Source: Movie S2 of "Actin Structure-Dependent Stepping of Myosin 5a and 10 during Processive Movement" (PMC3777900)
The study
The authors use TIRF microscopy of purified proteins, without cells, to compare how two-headed fragments (HMM) of myosin 5a and myosin 10 behave on single actin filaments and on flat, two-dimensional actin rafts cross-linked by fascin or α-actinin.

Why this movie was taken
It is the myosin 5a control on fascin rafts. Mouse myosin 5a HMM carries Alexa Fluor 488-labelled calmodulin, so bright spots in the grey image should be labelled myosin, single molecules in most cases. The rafts are rabbit skeletal muscle actin, assembled under a lipid monolayer and transferred to a coverslip; no separate actin channel is evident in the two frames seen. One small panel, 40 by 70 pixels, 162 frames. The paper gives 2 frames per second for its movies, played 2.5 times faster than real speed. Assays were at 23 °C; the ATP concentration for this movie is not stated. No clock or scale bar is visible.

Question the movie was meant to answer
What do individual labelled myosin 5a molecules do on a fascin-cross-linked actin raft: do they bind, stay, move or leave, and how?

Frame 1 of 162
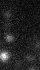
Purified myosin 5a, freed from the cell, is being tested on a flat sheet of actin filaments tied together by fascin. The HMM fragment keeps two motor heads on long, calmodulin-bearing lever arms but lacks the cargo-binding tail that folds back and inhibits the full-length motor. On single filaments, in other work, ATP drives it hand over hand toward the barbed end in steps of about 36 nm, with one head usually holding on while the other searches forward. That distance nearly matches actin's helical repeat, so the motor can walk fairly straight. Fascin normally bundles filaments with the same polarity; in a raft, neighbouring filaments may also offer the leading head sites to the side. The test is whether the motors bind, travel, switch tracks or let go.

At the start, at least two myosins are probably attached to the raft: one bright and one dimmer compact spot stand out, with several fainter signals around them. Unbound motors would diffuse too fast to form such spots. The brighter one may carry more labelled calmodulins, since each dimer has up to twelve sites, or may be two molecules too close to resolve. The actin is unseen, so filament direction is unknown, and one frame cannot separate walking motors from stationary ones.

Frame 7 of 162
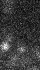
The brighter myosin 5a is walking along the raft. Over about 3 s it advances by roughly one spot width in a nearly straight line, toward its dimmer neighbour. The motion is directed and fairly steady, though it nearly pauses midway, so diffusion is unlikely. ATP must be turning over, and the motor probably makes many 36 nm steps too small to resolve here. Its heading probably marks the barbed-end direction of its unseen track, and so far there is no clear sideways switch.

A much fainter motor, clipped by the far side edge, moves the opposite way at a similar pace, also by about one spot width. It is a first hint that the raft holds filaments of both polarities, though so weak a signal needs a longer run to be convincing.

The neighbour behaves differently: it holds its place, then suddenly loses most of its signal about 2 s in, leaving a weak remnant at the same site. Bleaching of some calmodulin dyes, or one of two motors leaving, would fit better than release of a single motor. Overall contrast varies between frames, but this drop is clear relative to the walker. Other faint signals flicker nearby, perhaps brief binding.

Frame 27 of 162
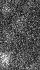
The brighter myosin 5a makes a long, one-way run, covering about four to five spot widths in 10 s. That is probably over a micrometre, so tens of 36 nm steps without both heads letting go. It slows about halfway, then picks up again, perhaps at an obstacle or after a slow step. The near-straight path suggests one track or closely parallel ones; a hop between parallel neighbours would be too small to see. The run passes the dimmer neighbour's site and continues. Late in the run the walker loses most of its signal but keeps advancing, which fits bleaching of some calmodulin dyes better than detachment.

The faint motor at the far side edge keeps its opposite heading, covering nearly two more spot widths in 4 s before reaching the rear corner. That makes filaments of opposite polarity on this raft likely.

By about 3.5 s in, a second bright motor stands more than a spot width from the neighbour's site, where a weak signal lay before, so it is probably newly bound. It stays roughly in place for over 2 s, then signals appear farther back in jumps too long for walking, as if motors were exchanging. Another bright motor is seen nearer the far side for only two time points, a brief visit. Late on, a bright motor behind the first walker's starting point seems to shift sideways, but its identity is uncertain, so a track switch is unproven.

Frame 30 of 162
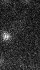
A new myosin 5a has docked on the raft between the first walker and the motor that had appeared behind its start. A modest spot shows there within half a second; half a second later a stronger one sits over half a spot width further back, against the first walker's heading, and then stays put. That jump is much faster than the earlier walk, so one motor letting go and rebinding, or a second molecule landing as the first left, fits better than stepping. It does not show that the raft's filaments have opposite polarity. By the last frame its signal stands out much more strongly from the noise, perhaps because binding partway through an exposure made it look weaker before, or because another motor joined it.

The motor behind fades over about 1.5 s to a trace at the field edge, through bleaching, release or departure from view. The first walker also fades near the opposite edge, perhaps still advancing, so the end of its run is unresolved.

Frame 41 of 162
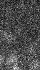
The newly docked myosin 5a starts walking within a second. Over about 4.5 s it covers roughly two spot widths in a nearly straight line at a steady rate, close to the first walker's average pace. It dims and recovers on the way, then is missing at the last time point, with its release or bleaching unresolved.

Another motor shows behind the walker within about 1.5 s, as a tail that becomes a separate spot. This one does not follow: it holds its place for most of the next 4 s, flickering and once nearly lost, at the site the stationary neighbour held in the opening seconds. A motor held on actin without stepping, or repeated short landings at one exposed site, would look alike. A separate motor appears briefly at the side edge beside it. Another, ahead of the walker, is seen for only two time points, slipping backward faster than walking. Brief binding or exchange between molecules fits better than a run toward the pointed end.

Several more signals come and go farther back, too crowded and faint to link into runs.

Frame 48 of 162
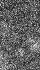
Two myosin 5a motors now walk side by side on the raft, in broadly the same direction. Motors landing on separate filaments and sharing a heading fits neighbouring tracks of like polarity, as fascin bundles usually have, although two runs cannot prove it. One motor, prominent near the rear of the raft half a second in, probably continues as the spot that advances about one and a half spot widths in 3 s. The other covers a similar distance in roughly the last 1.5 s, on a steeper path. It is diffuse partway, so its apparent speed may include a second motor. Both remain bound, the first one fainter.

A third motor, or a small cluster, behaves differently. It shines very brightly at one moment to the side of these tracks, at the site where a motor held its place in the previous interval and where a weak signal still stood, and is gone half a second later. Brief binding and release fits better than bleaching so many dyes at once. Its brightness compresses the display contrast, so the walkers' dimming then is not dye loss.

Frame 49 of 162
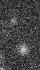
Motors exchange on the raft within half a second: one of the two walking myosin 5a molecules disappears while others probably land. The fainter walker's spot shifts forward by nearly half a spot width, faster than its earlier pace, and becomes much brighter. A single dimer would not regain that much signal by stepping, so a second labelled motor has probably bound just ahead of it, too close to resolve, and accounts for part of the apparent advance.

Its companion is no longer visible. It was too far from the field edge to have walked out at its previous speed, so release or bleaching is likelier, although the brighter motor compresses the contrast and could hide a weak remnant.

Well away from both tracks, another motor appears on the far side of the raft. A faint haze lay about a spot width away before, too far for a walk, so fresh binding fits best. A further signal at the near corner is cut off by the field edge.

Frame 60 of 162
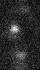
Several myosin 5a motors now walk the same way over different parts of the raft, so much of the raft in view probably offers filaments of like polarity, as fascin would favour. The motor on the far side advances about two spot widths in 4.5 s, fading as it nears the field edge, then probably walks out of view. Motors entering from both rear corners move in broadly the same direction. One keeps close to the side edge and could have left there; the other vanishes inside the field, so bleaching or release is likelier.

The bright central spot first advances and stretches, then resolves into two motors on separate paths, supporting my earlier guess that a second had joined. The brighter one disappears within a second; its fainter neighbour brightens and walks on slightly more than one spot width in 2.5 s. A sideways track switch by the brighter motor remains possible, but the spot already beside it makes this unnecessary.

By the end, the survivor is brighter, probably joined by another motor, with a weak signal trailing it. Fresh motors also land farther back.

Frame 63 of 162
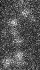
Myosin 5a motors now follow one another along the raft in a loose file, as expected if several use one track or closely parallel tracks of like polarity. The leader advances nearly one spot width in 1.5 s, close to the earlier walking pace, while the weak motor behind it edges forward. About 1 s in, the leader loses much of its signal and stands out far less from its neighbours. That fits departure or bleaching of the extra motor that probably joined it.

Farther back, a motor's spot stretches forward, then a compact spot lies more than a spot width ahead within a second. This is faster than the other walkers, so a second motor landing in front is likelier than one fast run. A fresh motor then appears near the vacated site, again pointing to accessible actin there, while others bind near the rear edge.

Ahead of the file, another motor brightens and edges backward by about a third of a spot width, opposite to the file. So short a shift could be exchange between motors or the first steps along a filament of opposite polarity.

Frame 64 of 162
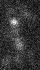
Myosin 5a motors keep exchanging on the raft faster than they walk. Within half a second, the leading motor moves little but stands out much more strongly from the noise. Another labelled motor has probably landed beside it, or the same one gave a weak signal in the previous exposure. That recovery weakens my earlier reading of its dimming as lasting bleaching; departure of one motor and arrival of another remains possible.

Farther back, the compact motor spot becomes a longer patch extending behind its old position, while the freshly landed motor behind it is largely gone, leaving only faint signal near its site. That motor would have had to cover over a spot width in half a second to join the patch, several times the walking pace. Release there and a new landing between the two sites is likelier, though fast rebinding of the same molecule is possible.

The motor ahead looks weaker beside the bright leader, but against the noise it keeps nearly all its strength and has edged a little farther back. It is still bound, and its heading still opposes the file. The signal at the rear corner weakens more but also persists.

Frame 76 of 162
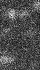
Myosin 5a motors now use the same path one after another, the clearest sign yet of a shared track or closely parallel tracks. The bright leader advances about two spot widths in 3 s, slightly faster than most earlier walkers, and stays bright nearly to the field edge. It then probably walks out, though release is possible. A second motor appears beside and behind it near the end, too suddenly to be its follower.

That follower gathers from the elongated patch behind, slows for over a second, then walks on through the leader's former positions, arriving about 6 s in well ahead of the leader's starting point.

The faint motor to their side goes the other way throughout, covering a little over two spot widths obliquely rearward in 6 s, an ordinary walking pace. A run this long fits an oppositely oriented filament beside the shared forward track better than exchange.

Near the rear edge, another motor shifts sideways and slightly backward by about one and a half spot widths in 3 s, ending as a broad patch. A third filament direction could explain it; successive landings remain possible. Fresh motors also bind at the front corner and beside the follower.

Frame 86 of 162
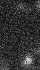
Myosin 5a motors walk in opposing directions over much of the raft, so fascin has probably not given it one polarity. The faint rearward motor is the steadiest evidence: it covers another two spot widths in 5 s, drawing close to the side edge at an ordinary pace. The follower keeps its forward heading and reaches the front edge in about 2.5 s, then probably walks out. Meanwhile the motor beside it also moves rearward, by over one spot width in 2 s, fading as it goes.

Nearer the rear, two motors appear within a second. One nearly vanishes half a second later; the other probably continues as the spot that travels sideways and rearward nearly two spot widths in 3 s, before fading near the corner. Oppositely or obliquely oriented filaments fit these paths best, though successive landings could mimic parts of the shorter ones. Stage drift cannot explain opposing motions, and the front-corner motor barely moves.

Late on, a diffuse new signal shifts sideways and becomes compact and bright, through stepping or another landing. Its brightness compresses the contrast, so weaker motors may still be bound.

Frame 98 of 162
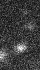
Myosin 5a motors now walk toward each other from opposite ends of the visible raft, strengthening the case that its filaments do not all share one polarity. At the far end, a motor covers about two spot widths in 5 s, nearly pausing once before moving on at an ordinary walking pace; a weak signal, probably a second motor, persists behind it. At the other end, the bright motor from the last note moves over one spot width obliquely inward in 2.5 s, then is missing half a second later. A new motor appears close to that site and advances inward by about one spot width in 2 s, becoming brighter, so this part of the raft is used again.

Another motor enters near the same end and travels obliquely toward the side edge, reaching it in about 3–4 s. Its path suggests a differently angled filament. Signal at that edge later shifts along it, perhaps a fresh landing. By the opposite side edge, the faint rearward motor probably finishes its run near the rear corner about 3 s in. The two inward runs stay well apart, so a meeting between opposing motors is not shown.

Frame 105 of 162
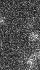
The two opposing myosin 5a motors keep their headings along well-separated paths, so oppositely oriented filaments remain the best explanation. The bright inward motor advances most of a spot width in 2.5 s. About 1 s in it loses over a third of its signal and stays dimmer while still walking, as expected if some dyes bleached or a companion left. Within the next second it vanishes well inside the field, by release or bleaching. The motor from the far end is still over a spot width to its side then, so a collision is unlikely. That motor progresses about one spot width over 3.5 s, slower than most earlier runs.

Landings continue around them. A motor appears behind the inward walker's path, then is missing half a second later as a weak signal already present more than a spot width away brightens. Walking could not cover that gap, so release plus a second landing, or rebinding, fits better. The brightened signal then spreads toward the side edge, probably as several motors. At the opposite edge, the oblique motor's signal shifts inward, disappears, then a brief spot shows farther along; continuity is unproven. Ahead of it, another motor, clipped by that edge, advances about one spot width inward in 2 s.

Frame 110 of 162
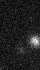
Myosin 5a motors again walk in opposing directions, so this part of the raft still looks mixed in polarity. From the group of signals near one end, a motor emerges and travels inward and obliquely by about one and a half spot widths in 2.5 s, an ordinary walking pace. It stands out most after 1.5 s, then weakens relative to the noise yet keeps its heading, so partial dye loss or departure of a companion fits better than complete release.

The motor from the far end advances well over half a spot width in the first 1.5 s, faster than in my last note. Its signal then brightens sharply while its centre shifts slightly back. Another labelled motor landing just behind it would explain both changes better than a backward step. The two paths remain laterally separated.

At the opposite edge, a motor lingers for about 1 s, then disappears. A weak signal appears farther inside for one time point, too far away for a walk, probably a brief landing.

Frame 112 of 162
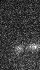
The opposing myosin 5a motors come almost level on the raft, nearly two spot widths apart sideways, so they seem to be passing on separate tracks. The motor from the far end barely moves for half a second. Its signal then drops sharply while its centre jumps forward by over half a spot width, too fast for ordinary walking. This supports my earlier guess of a second motor landing just behind: once that rear companion let go or bleached, the original walker ahead would set the position. Release and a fresh landing in front could look the same, and the remaining signal is broad and noisy.

The inward motor shifts obliquely by about a third of a spot width in 1 s, and its signal recovers while its bright neighbour still sets the contrast. That recovery makes lasting dye loss, which I suggested last time, less likely; a weak exposure or another motor joining fits better.

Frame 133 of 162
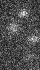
Myosin 5a motors use at least three track directions. The passing motors separate: the one nearer the side edge covers about two spot widths in 3.5 s and nears a corner, while its partner moves most of a spot width the other way before fading. A brighter motor appears ahead of that partner, too far for half a second's walk, so it probably landed there; it is gone 1 s later.

Near the rear, a motor then travels sideways by over one and a half spot widths in 4 s, along the band where an earlier motor also moved sideways. A crossing filament there could explain both runs.

Another motor enters from the side and walks obliquely forward for about three spot widths in 6.5 s. Followed at every time point, its path is close to straight, so no track change is needed. A fainter motor comes the opposite way for about three spot widths in 7 s. The two pass about 8 s in, only about one spot width apart, and both go on. Oppositely oriented filaments must therefore lie within a few hundred nanometres of each other, unless they overlap. From the front edge, a third motor follows the rearward heading by about one and a half spot widths in 3 s.

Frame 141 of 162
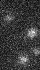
Opposing myosin 5a motors pass again on separate tracks. One walks obliquely inward about two spot widths in 4 s, an ordinary, fairly steady pace. The other goes the opposite way by about one spot width. They draw level about 1.5–2 s in, well over a spot width apart sideways, and both keep their headings. A second crossing of this kind is firm evidence for oppositely oriented filaments, and it argues against stage drift.

The slower one is the forward oblique walker from the last note, now covering less ground per second but still on nearly the same line, as expected on a single angled filament. A third motor near the side edge, the one it passed earlier, advances over one more spot width rearward at a steady pace. It shares the inward walker's heading, so neighbouring filaments may share polarity on that side.

A weak signal ahead is lost within 1.5 s. Later, another motor lands near that end, bright enough at first to make the others look dimmer, and barely moves in the last half second.

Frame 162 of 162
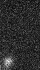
Myosin 5a seems to take its most curved path at the end of the movie, but a handover probably makes the main bend. A bright motor moves lengthwise along one side for about 3.5 s, late on faster than most walks. About 4.5 s in, two spots about one spot width apart are present in the same exposure; half a second later only the farther one remains. No walker covers that gap in the time, so one motor letting go and rebinding, or a second one landing, fits better than stepping round a corner. The motor there then moves sideways along the rear edge and turns slightly back, covering roughly two and a half spot widths in the last 5 s at an ordinary pace. Earlier motors also went sideways nearby, so a crossing filament is plausible, though clipping may distort this arc.

The motor on the oblique track keeps its heading, opposite to the bright one, then fades near the far corner, probably walking out. The rearward motor by the side edge also reaches its corner, while the other one near the rear fades inside the field. Signals at a near corner and a side edge are brief. The raft then looks almost empty, so binding is sparse here.

Overall, individual motors land, walk directionally and leave, on tracks of mixed orientation; switching is unproven.

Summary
Myosin 5a HMM has two motor heads that bind actin, turn over ATP and, in other work, step hand over hand toward the barbed end. Here labelled motors land on an unseen fascin raft, walk and disappear over 80.5 s. The first walker makes a near-straight run of several spot widths over about 13 s, pausing or slowing on the way. During its first 7 s a faint motor at the far side already walks the opposite way. From about 15 to 30 s most traceable motors share one forward heading, and at 31–37 s one follows another along the same path. A faint motor walks rearward from about 29 to 45 s, and opposing runs then recur almost to the end. Opposing motors pass on separate tracks at about 63 s and again at 66–70 s. Rearward runs keep mostly to one side of the field and forward runs to the other, with overlap between. Motors also move sideways near the rear at about 34–38, 57–62 and 75–80 s. Most runs cover roughly 0.4–0.6 spot widths per second. Runs end at the field edge or in loss of signal, where release and bleaching look alike. The raft thus appears to offer tracks of several orientations.

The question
The movie answers partly. Individual myosin 5a molecules bind, mostly travel in one direction, and disappear; some hold their place or appear only briefly. Frames 1–27 and 120–148 show the clearest long runs, frames 64–76 successive motors on one path, and frames 124–141 opposing walkers keeping their headings as they pass. Switching between filaments is not shown. The long oblique run in frames 120–148 is nearly straight, and at the late bend two spots are present together at frame 150, which favours a handover. Hops between close parallel filaments cannot be seen. Run length and dwell time are also uncertain, because the field is small, contrast varies, and bleaching can look like release.

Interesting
First, opposing runs suggest mixed filament polarity, although fascin bundles have uniform polarity in other work (PMC12086090). Two opposing walkers pass only about one spot width apart, so the raft may contain narrow domains side by side, or overlapping filaments. I am confident of the opposing motion, less so of its cause. Polarity-marked actin filaments, imaged with the motors, would test it.

Second, motors reuse paths, notably the forward path at 31–37 s and the sideways band near the rear. Repeated landing at fixed sites is less certain: one site is visited several times before about 22 s, but over the whole movie it is occupied no more often than many places that motors walk through. Confidence is moderate for shared paths, low for preferred sites. A landing map from a longer movie, compared with an actin image and with randomly placed landings, would test clustering.

Third, walkers pause, and crossing tracks seem to be available, yet no motor is clearly seen to turn. In other work, cargo carried by about ten myosin Va motors turned at a third of filament intersections (PMC5461480); one motor within a cross-linked raft may behave differently. Confidence is low either way, because neighbouring motors confuse identity. Sparser motors with a brighter, more stable label, tracked at nanometre precision over imaged actin at several fascin densities, would separate switching, bent tracks and handover.

